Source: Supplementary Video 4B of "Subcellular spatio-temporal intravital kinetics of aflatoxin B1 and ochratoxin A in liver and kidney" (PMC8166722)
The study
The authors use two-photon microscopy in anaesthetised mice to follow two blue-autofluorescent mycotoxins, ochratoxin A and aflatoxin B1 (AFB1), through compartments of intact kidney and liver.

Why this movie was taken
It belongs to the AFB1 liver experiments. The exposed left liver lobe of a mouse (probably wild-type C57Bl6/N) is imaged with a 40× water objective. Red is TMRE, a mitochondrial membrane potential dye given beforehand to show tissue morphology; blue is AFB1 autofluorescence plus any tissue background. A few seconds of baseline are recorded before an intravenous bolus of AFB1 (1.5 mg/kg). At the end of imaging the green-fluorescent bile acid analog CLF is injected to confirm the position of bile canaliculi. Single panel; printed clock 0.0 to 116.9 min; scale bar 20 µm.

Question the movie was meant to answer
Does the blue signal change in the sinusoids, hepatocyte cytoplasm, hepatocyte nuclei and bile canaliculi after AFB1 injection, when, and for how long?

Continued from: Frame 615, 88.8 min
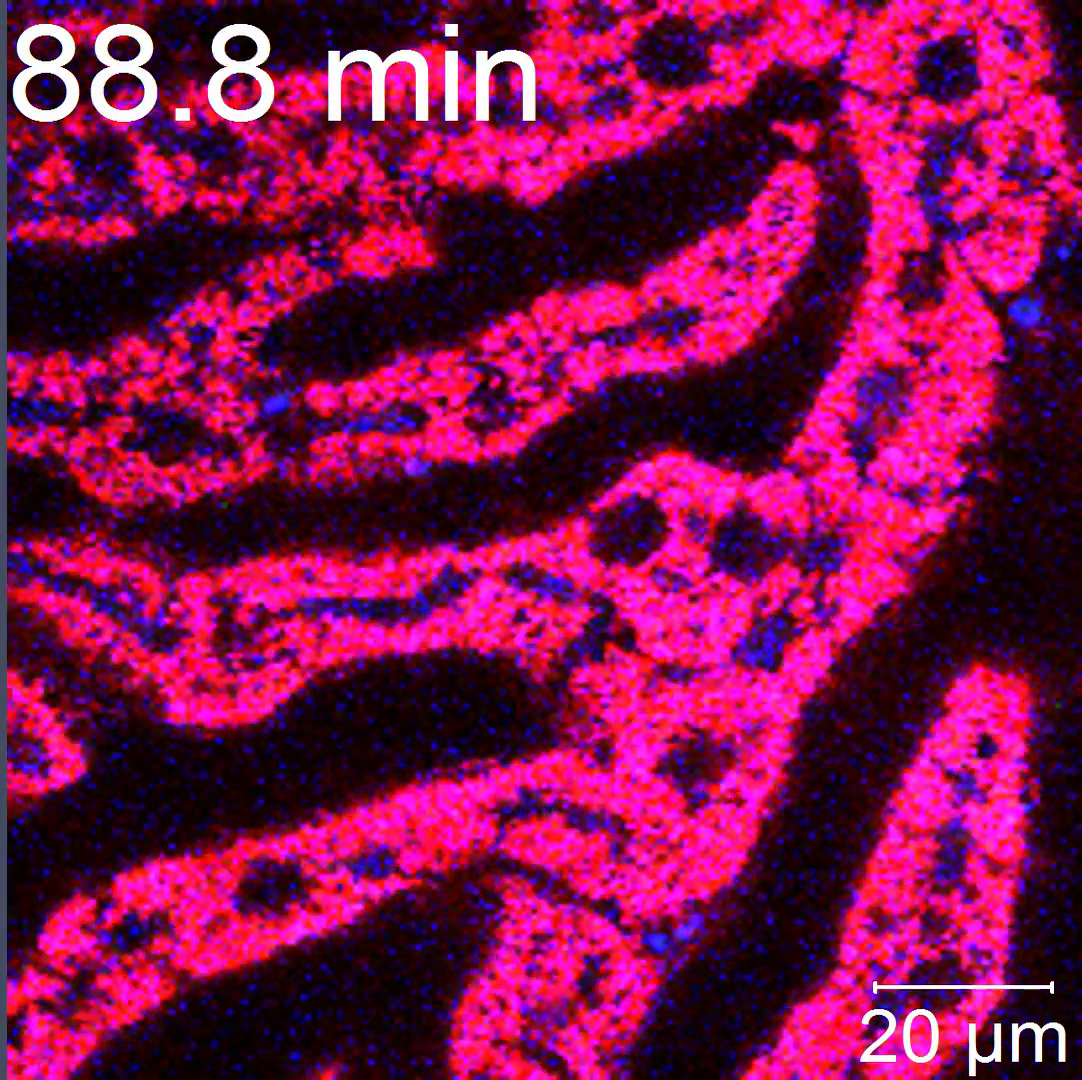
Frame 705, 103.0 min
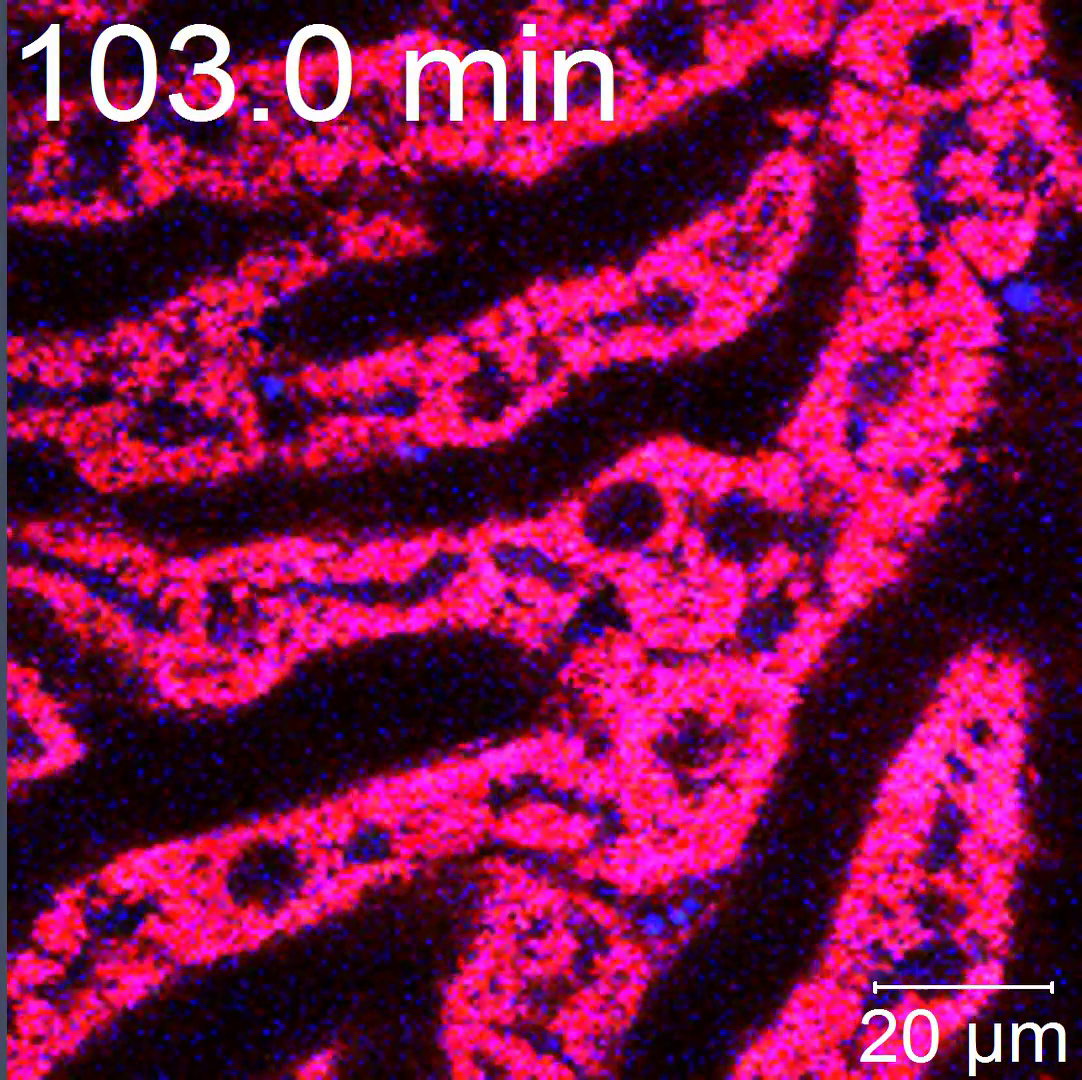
Hepatocytes are near the end of visible clearance, and the system changes little over these 14 minutes. Nuclei are now almost back to their pre-dose AFB1-channel level, which argues against substantial return of fluorescent toxin to them; sparse DNA adducts could still be present but undetectable. The likely canaliculi still carry a little signal, but the long seam in the central plate and a broader patch near the paired nuclei are somewhat dimmer by 103.0 min. The seam keeps its course, so this fits bile slowly draining what remains while hepatocytes supply little more, although small focal shifts and bleaching could contribute.

The compact spots beside sinusoids stay in place and remain bright in both the AFB1 and CLF channels, strengthening the case for a stationary store. Granular CLF-channel signal in hepatocyte cytoplasm also keeps climbing and is now several times its starting level. This must be autofluorescence or a toxin product, since no seam fills with CLF, and the canaliculi remain unconfirmed.

The lower-plate nucleus regains a larger, clearer outline, supporting the view that its earlier shrinkage was optical. Brief TMRE-positive flecks in sinusoids suggest continued blood flow, and hepatocytes retain mitochondrial TMRE.

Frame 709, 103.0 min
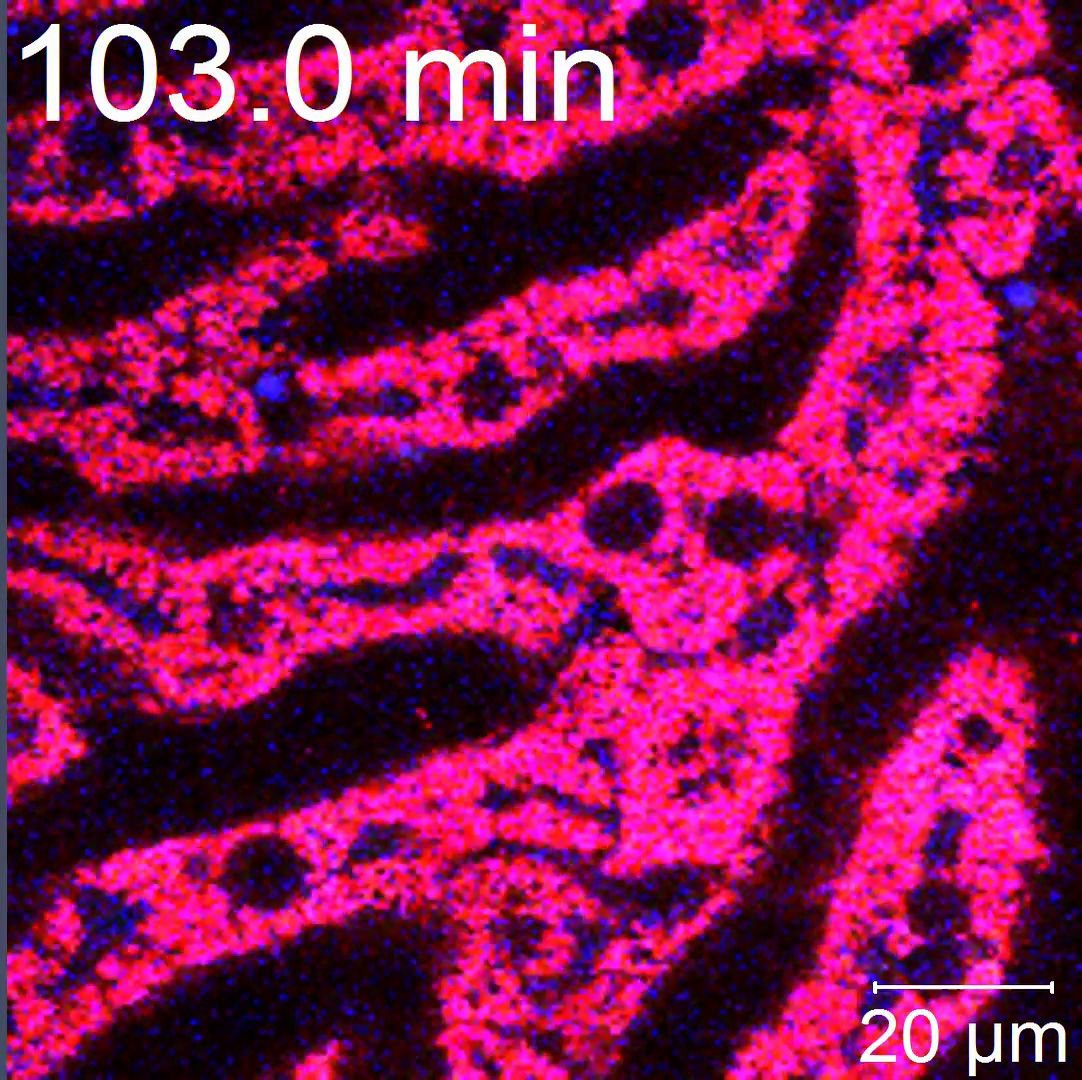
Hepatocytes did not change physiologically here. The liver lobe moved briefly, probably with a breath or with movement of the animal, and settled at a slightly different depth. The printed clock does not advance, so only seconds have passed, far too short for the slow clearance seen earlier to progress visibly.

The new depth cuts the same cells differently. The second of the paired nuclei and one in the lower plate look rounder, while a nucleus between them is now barely caught. The twin compact spots beside the lower sinusoid have left the plane, whereas spots at two other plate edges remain, so their loss is not release of a stored fluorophore.

Nuclei remain depleted of AFB1-channel signal, and the long seam, probably a canaliculus, keeps its course and faint fluorescence. Hepatocytes recover the same TMRE pattern after the displacement, so their mitochondria remain polarised. CLF has not visibly reached the canaliculi.

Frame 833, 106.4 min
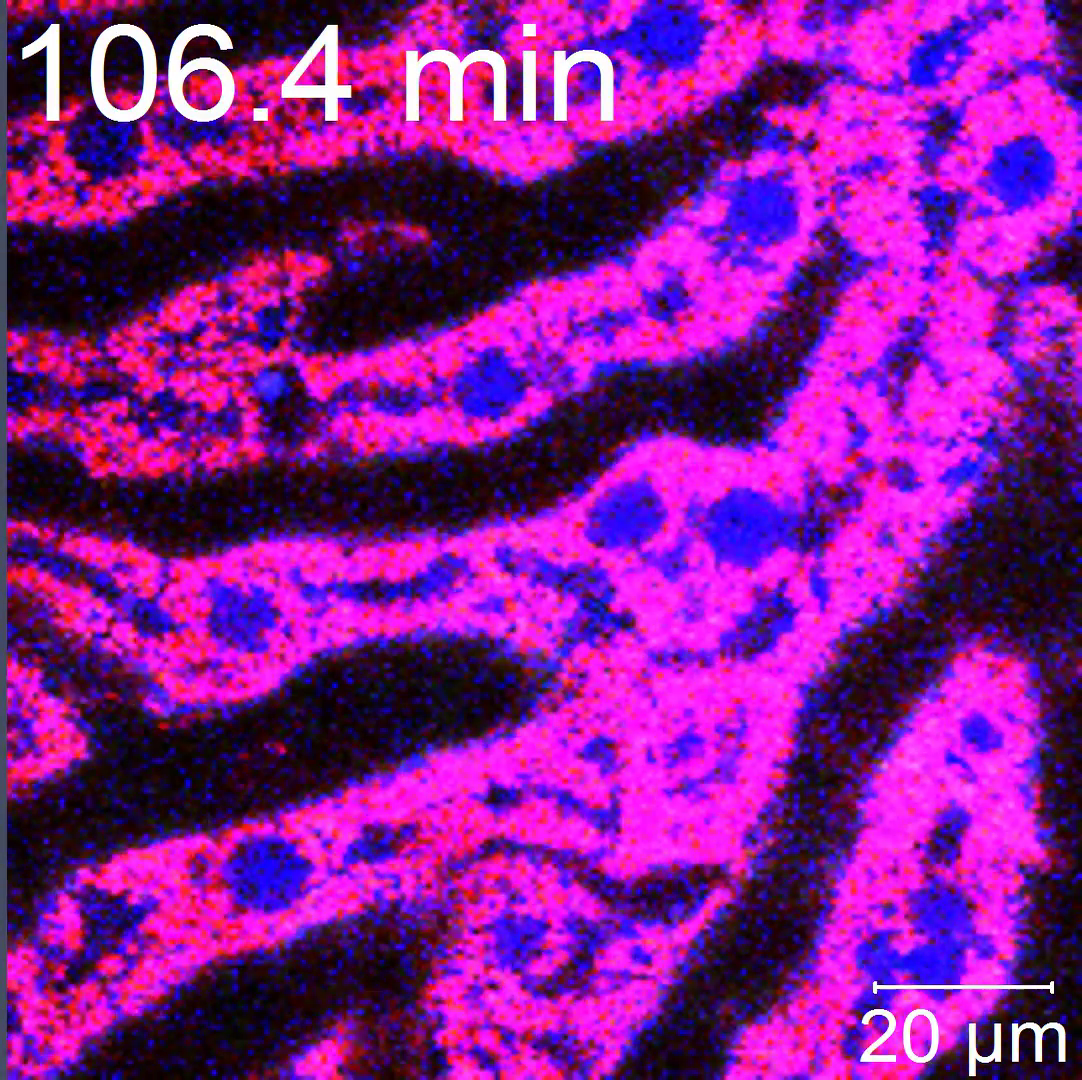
Hepatocytes are suddenly filling with a nuclear-permeant fluorophore again, most likely a second pulse of AFB1. A small step comes first: between about 103.3 and 104.6 min, right-hand and lower hepatocytes gain about a tenth in the AFB1 channel while left-hand ones do not and TMRE is steady, perhaps a little toxin leaving the line. The main rise begins at about 105.5 min; nuclei are clearly brighter by 105.7 min and strongly filled by 106.4 min, as is the cytoplasm. This repeats the first uptake but takes roughly 45 s instead of 25 s, suggesting slower or more diluted delivery. It is far too fast for stored toxin to be redistributing. An undocumented second dose, or residual toxin flushed from the line ahead of CLF, could supply it. CLF bleed-through fits poorly: the rise begins almost a minute before CLF first hazes the sinusoids, and nuclei show little CLF signal.

Filling is uneven: left-hand hepatocytes trail by about 45 s. The same cells lagged by several seconds in the first pulse, so a fixed feature such as their perfusion path probably sets the order, which argues against a detector change. Several nuclei entered focus before this rise. Canaliculi show no enrichment yet, and TMRE is retained. The refilling nuclei show that earlier dimming was not lost sensitivity, supporting true clearance.

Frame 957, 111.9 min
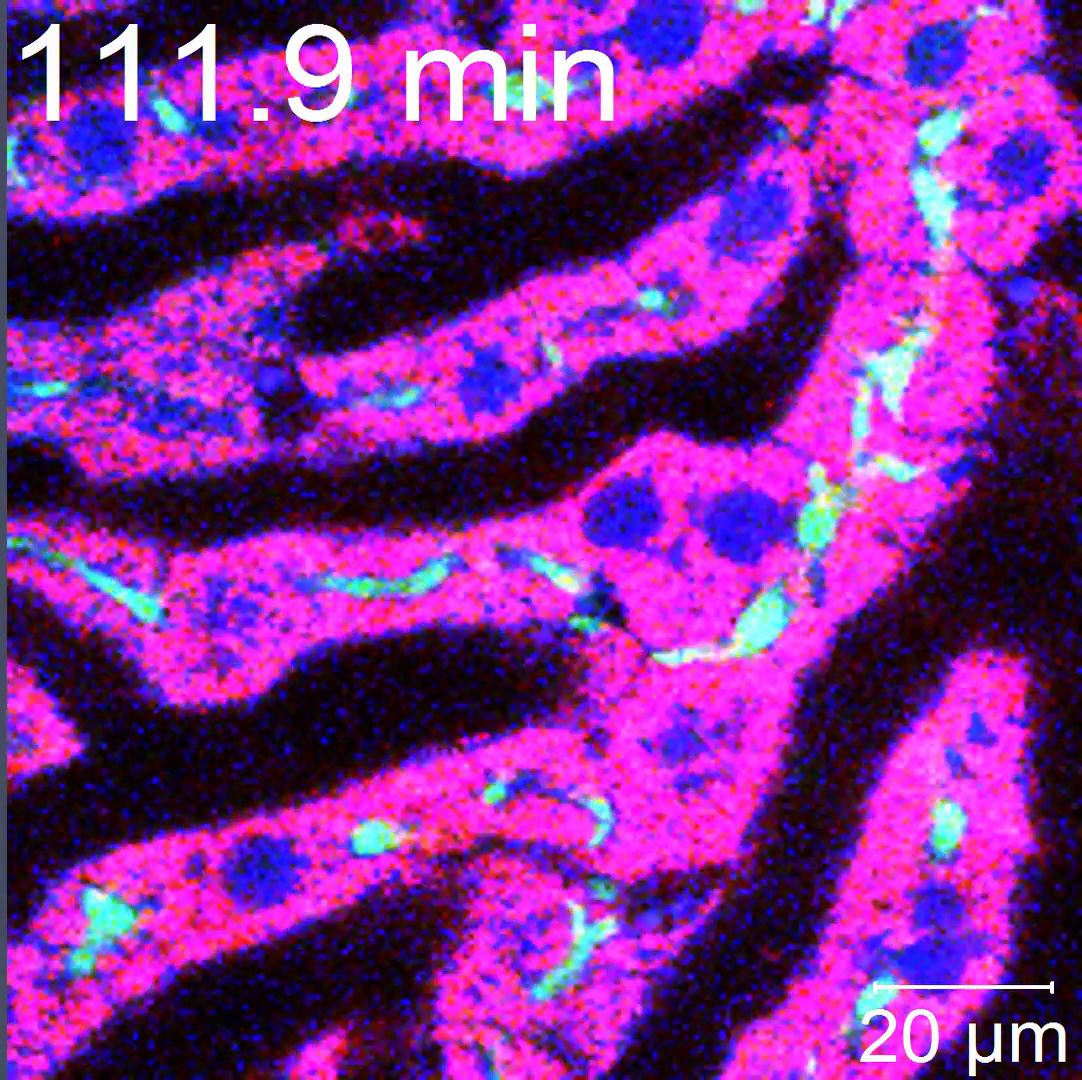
Hepatocytes now carry CLF from blood to bile, confirming that the seams followed earlier, including the long one in the central plate, are bile canaliculi. The passage shows each compartment in turn. CLF hazes the sinusoids from about 106.4 to 106.6 min and brightly lines the hepatocyte surfaces facing them until about 107.4 min, probably in the space of Disse. Hepatocyte cytoplasm then roughly doubles in the CLF channel, levelling off by about 107.6 min, with nuclei gaining less, while the sinusoids clear. The first canalicular signal appears at 108.5 min beside the paired nuclei, and by 111.9 min CLF fills the branching network far above the cytoplasm. The same order, sinusoid, Disse space, cytosol, canaliculus, is known for CLF in mouse liver [PMC5316407]. Mrp2 is a likely apical carrier. The network therefore still transports after AFB1. Some canaliculi look broad, but their outlines were already similar before filling.

The lagging left-hand hepatocytes catch up in AFB1-channel signal, and nuclei elsewhere begin to dim from about 109 min. Canalicular AFB1-channel signal also rises, but CLF spillover could explain that. A compact spot beside a sinusoid does not fill with CLF, consistent with a non-biliary store. Mitochondria retain TMRE.

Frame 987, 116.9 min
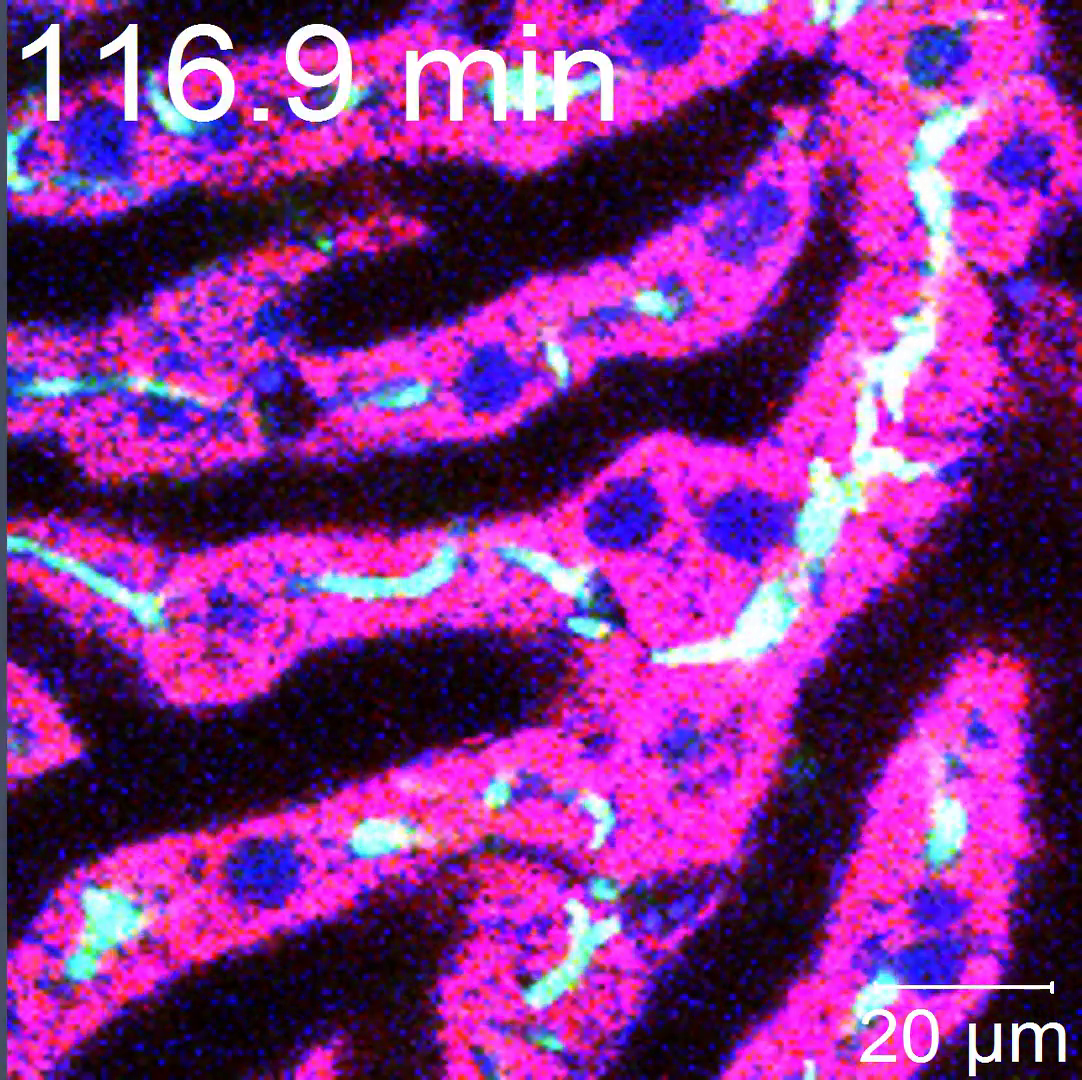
Hepatocytes keep concentrating CLF into bile. Canaliculi brighten progressively from 111.9 to about 114.5 min and more slowly afterwards, as if secretion and drainage were nearing balance, though display saturation could hide a further rise. Gaps close along the right-hand network, and a thin canaliculus in the lagging upper-left plate becomes clearer. Hepatocyte cytoplasm keeps the dim CLF level it reached during uptake and begins to ease, nuclei hold less, and the sinusoids are dark. The sharp step from cytoplasm to canaliculus therefore reflects continuing uphill export, with no gross leak across tight junctions evident.

The brightest canaliculi now also give TMRE-channel signal. Because this tracks CLF, spillover is likely, although hepatocytes can export cationic dyes through P-glycoprotein. Their AFB1-channel rise therefore cannot be read as toxin secretion.

Nuclei dim modestly and the upper-left cytoplasm loses AFB1-channel signal, so clearance of the second pulse is beginning. A small CLF-filled spot lies between the tip of a plate and the TMRE-positive body in the sinusoid beside it. If it is a short canaliculus, that body is a hepatocyte edge, not a Kupffer cell; an adherent cell holding CLF remains possible. Mitochondria stay polarised to the end.

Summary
Hepatocytes sit between blood and bile: they take solutes from sinusoids, metabolise them, and secrete products into canaliculi sealed between neighbours. At 0.0 min their nuclei and sinusoids were nearly dark in the AFB1 channel, over a cytoplasmic background probably due to NAD(P)H. From about 0.5 min AFB1 filled cytoplasm and nuclei together, saturating most of the display by about 1.0 min, as expected for a small lipophilic molecule. Clearance was slower: from 11.5 min the nuclear excess roughly halved every 20 min, and nuclei neared their pre-dose level only by about 90 to 100 min. The canaliculi held their signal while the cytoplasm and nuclei faded, overtaking both by about 21 min, which fits secretion of toxin or fluorescent metabolites into bile; they then dimmed from roughly 35 to 40 min onward. At 105.5 to 106.4 min nuclei abruptly refilled, probably from a second pulse of toxin. CLF then passed from sinusoids through hepatocyte cytoplasm into canaliculi, first at 108.5 min and bright by 111.9 min, so transport into bile still worked. Hepatocytes retained TMRE throughout, arguing against gross mitochondrial depolarisation, though TMRE here is not a calibrated measure of potential.

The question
The movie answers it partly. Cytoplasm and nuclei rise from about 0.5 min and plateau by 1.0 min, with saturation hiding the true peak. Nuclei then decline steadily, still well above baseline at 32.1 min and about halved again by 52.8 and by 73.5 min; cytoplasm nears its pre-dose background over the same period. Sinusoids show only a faint haze that tracks the hepatocytes, so plasma kinetics stay unresolved; rapid extraction or absorption by blood could hide toxin. Canaliculi outshine nuclei and cytoplasm at about 21 to 53 min, fall below cytoplasm by about 63 min, and are weak by 103.0 min; CLF at 116.9 min fills these same seams, confirming their identity. Their exact onset remains uncertain because of a focal shift at about 17 to 21 min, and bleaching may contribute to the fading. Fluorescence cannot separate AFB1 from metabolites or adducts, the display scale is not calibrated, and CLF spillover finally obscures canalicular AFB1.

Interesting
1. Nuclei refilled within a minute at 105.5 to 106.4 min, before CLF appeared. A second bolus or toxin flushed from the line is likely (fairly confident). Left-hand hepatocytes lagged in both pulses, by several seconds and then by about 45 s, which probably reflects a fixed perfusion path. Injection records, a vehicle flush and a plasma dextran tracer would test this. If confirmed, it offers a within-animal comparison of uptake before and after exposure.

2. Compact spots at plate edges grew brighter from about 30 to 100 min while canaliculi faded, and hepatocyte cytoplasm slowly gained granular signal in the CLF channel before any CLF was given. Similar spots are present before any toxin rise in another liver recording of the study. Lysosomal or lipofuscin-like autofluorescence, perhaps increased by light or oxidation, is likely (moderately confident that the spots are non-biliary, unsure of cell type); trapped toxin products are an alternative. Emission spectra, stellate or Kupffer reporters and equally imaged toxin-free controls would separate these.

3. The brightest canaliculi gained TMRE-channel signal as CLF accumulated. Spillover is most likely, but P-glycoprotein export of TMRE is possible (low confidence). CLF without TMRE, and TMRE with a P-glycoprotein inhibitor, would distinguish them.

